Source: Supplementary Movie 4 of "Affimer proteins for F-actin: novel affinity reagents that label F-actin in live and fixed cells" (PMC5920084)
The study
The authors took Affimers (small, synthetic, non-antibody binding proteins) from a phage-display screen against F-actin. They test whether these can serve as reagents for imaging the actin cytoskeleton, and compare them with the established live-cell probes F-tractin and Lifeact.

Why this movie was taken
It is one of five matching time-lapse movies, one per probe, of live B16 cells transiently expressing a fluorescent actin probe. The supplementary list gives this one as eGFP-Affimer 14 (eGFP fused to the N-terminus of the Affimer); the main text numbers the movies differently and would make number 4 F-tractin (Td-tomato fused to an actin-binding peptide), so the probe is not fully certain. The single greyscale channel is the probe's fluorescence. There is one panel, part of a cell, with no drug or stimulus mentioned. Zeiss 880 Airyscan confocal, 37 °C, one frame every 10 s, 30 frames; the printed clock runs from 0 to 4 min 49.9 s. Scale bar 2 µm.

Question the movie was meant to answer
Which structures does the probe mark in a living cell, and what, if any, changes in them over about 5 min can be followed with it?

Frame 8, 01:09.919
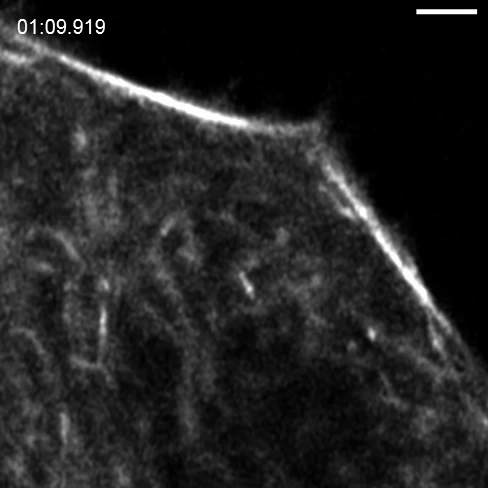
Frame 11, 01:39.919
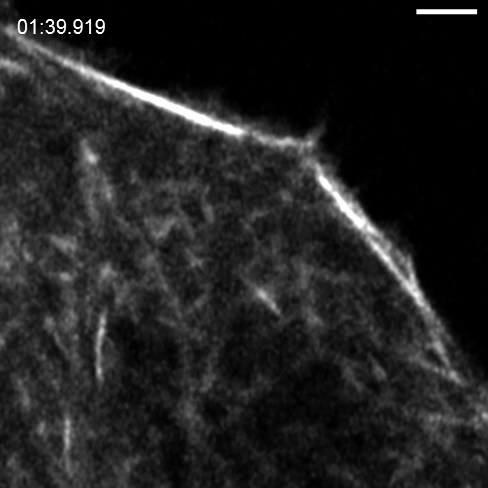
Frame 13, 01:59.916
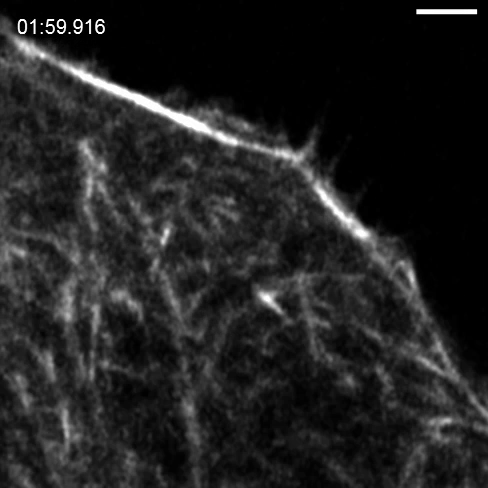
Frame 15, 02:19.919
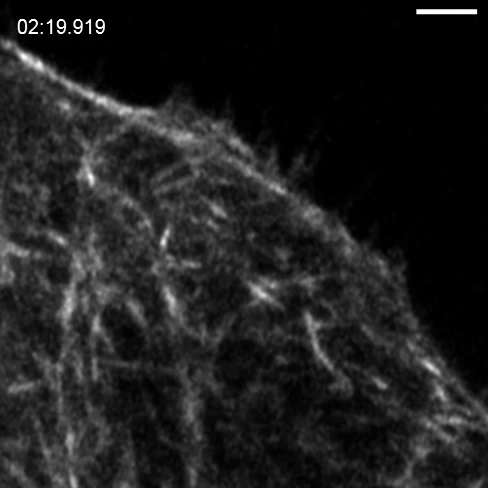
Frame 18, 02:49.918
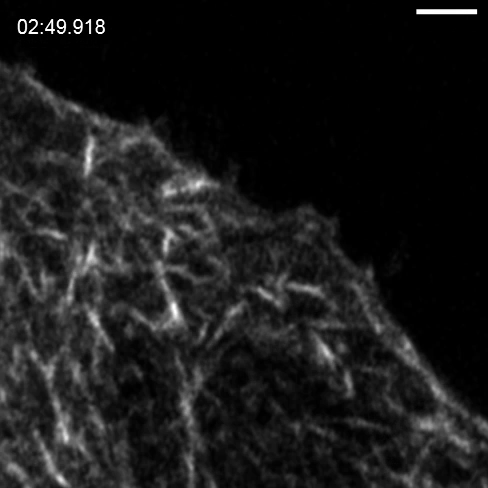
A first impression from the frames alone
An interior actin node links to the edge cable just before the cable fails, near the point where it splits. At 2:10 the upper cable is still dense, and a faint strand already runs from an interior star-like node up to it. At 2:20 the cable keeps some density on the far side of roughly that junction but frays into diverging strands on the corner side. The strand is now clearer and the node is brighter, and the node is at its densest at 2:30. The earlier notes mention the link only after failure. Established knowledge: a side load on a tensed bundle can kink or unbundle it, and myosin can gather filaments into asters. Inference: the node may have pulled on the cable sideways, or taken over its load or its filaments. The link could also be a strand that peeled off because the cable was already failing. One event sampled at 10 s cannot decide the order of cause.

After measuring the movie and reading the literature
Inner actin strand touches a failing edge cable
A thin actin strand does run from a bright spot inside the cell to the edge cable just before the cable falls apart, but such a strand was detected in eight of twelve frames before the collapse and only the last was followed at once by failure, so it looks like an ordinary link rather than the trigger.

No test of cause was possible: there is no myosin or adhesion label, one optical section, and one event in one cell.

The movie shows the corner of a B16 cell bordered by two dense actin cables. Fig. 6 shows the same cell labelled Affimer 14, which settles the probe. At about 2:20 the cables dissolve and the edge sweeps inward. The first reader noticed a strand joining an interior star-like node to the upper cable just before, and asked whether the node pulled the cable apart.

The strand exists. In frames 13-16 a ridge about 1.8 µm long runs from node to cable, and the node is densest at frame 16.

It is not special to the failure. Against the same search elsewhere in the zone, a link stood above the 95th percentile in 8 of the 12 frames 3-14; only the last was followed at once by collapse. At frames 4-5 it was as strong as at frame 14, and the cable then stayed dense for some 90 s. The frames are not independent, and I take the earlier patch to be the same node. The node was nearly as bright at frame 10.

The earliest measured changes lie elsewhere. The lower half of the right-hand cable fades over frames 10-13, and the upper cable moves inward faster toward the corner. At frame 14 two stretches toward the corner are at 0.67 and 0.60 of their earlier signal, while the stretch at the strand's foot is at 1.13; then every part drops in one interval. Against a clean corner-first story, the extreme tip end was still at 1.37, corner signal had varied earlier, and the whole cable had moved inward at similar speed at frame 2 without failing. Clipping can also hide loss.

There is no sign of side-pull. A hauling strand should bend the cable inward; the junction bows outward by about 1.3 px at frame 14. An injected 4 px cusp was recovered, though about 2 px might be missed. The fork in frame 15 sits 0.5-1 µm from the strand's foot, where a thin veil already lay outside the cable; I infer that the fork is the cable parting from that veil.

My reading is that the strand is one recurrent network link, incidental to a whole-edge retraction. What released the tension is untested; a role for the node in the last 10 s is not excluded but has no positive support.

The source passages, Fig. 6 and the movie list do not mention it. Interconnected stress fibres (PMC7877910), bundle breaks and actin stars are known. None of five other movies sampled shows a comparable failure.

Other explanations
1. The node pulled or kinked the cable sideways (first reader's idea; about 6%). For: link present at 13-14, fork within 1 µm. Against: no inward cusp (about 130 nm would have shown in frame 14; about 65 nm might be masked by the outward bow), full signal at the junction, 7 harmless linked frames of 8.
2. The node took over load or filaments (about 5%). For: node brightens 140 to 201 over frames 14-16. Against: 180 at frame 10 with the cable intact; other interior bundles sharpen too.
3. The strand peeled off the failing cable (about 7%). For: clearer at 15-16. Against: present at 13 and in six earlier frames with the cable intact.
4. Focus change or projection, strand and cable in different planes (about 12%; may combine with the best explanation). For: interior texture sharpens as the cable dims from frame 13; mean signal in the cell mask hardly changes from 13 to 16 (49.6 to 47.8). Against: real inward motion of edge and corner; part of the cable stays sharp in frame 15. No z-stack, so not excluded.
5. Bleaching as the cause of failure: rejected. Most of the cable is stable in 7-11, then half the signal goes in one interval.
The remaining 10% or so is causes outside the field or unlabelled.

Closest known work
Nearest, opened in passages: PMC7877910. It states that ventral stress fibres form a mechanically interconnected network, that fibres can split, and that cortical fibres can join pre-existing bundles at one end. Same: side links between bundles are normal. Differs: no edge collapse in the passages read.
PMC3749209 (opened in passages): spontaneous stress-fibre strain sites that thin over 2-5 µm, then repair or break with retraction of both ends. Same: spontaneous failure of a tensed bundle. Differs: fibroblasts; no side link in the passages read.
PMC5316839 (opened in passages): actin vortices, stars and asters in HeLa, Arp2/3- rather than myosin-driven, linking to cortical actin within 10 s. Differs: no edge cable.
PMC5708734 (search result only, not opened): cortical actin clusters.
Left as new: only this one recorded instance of a recurrent node-to-cable link with Affimer 14. Ten title-and-abstract searches found no paper on such a link preceding cable failure, which is weak evidence of absence.

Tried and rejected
Free minimal-cost path contrast was too permissive and partly contaminated by the saturated cable: frame 14 ranked at the 50th percentile. I replaced it with straight three-segment prominence and a null; that choice favours straight strands. The single-maximum cable trace hit the blanked clock area and lost the cable after frame 15; those values and the later node-to-cable distances were discarded. The path-tracked cable is ambiguous from frame 15, so speeds there are not used. The corner finder failed at frame 16. Bleaching and repeated frames were rejected as causes. My own first wording, that thinning runs cleanly from the corner inward, was withdrawn because the tip end stayed bright.

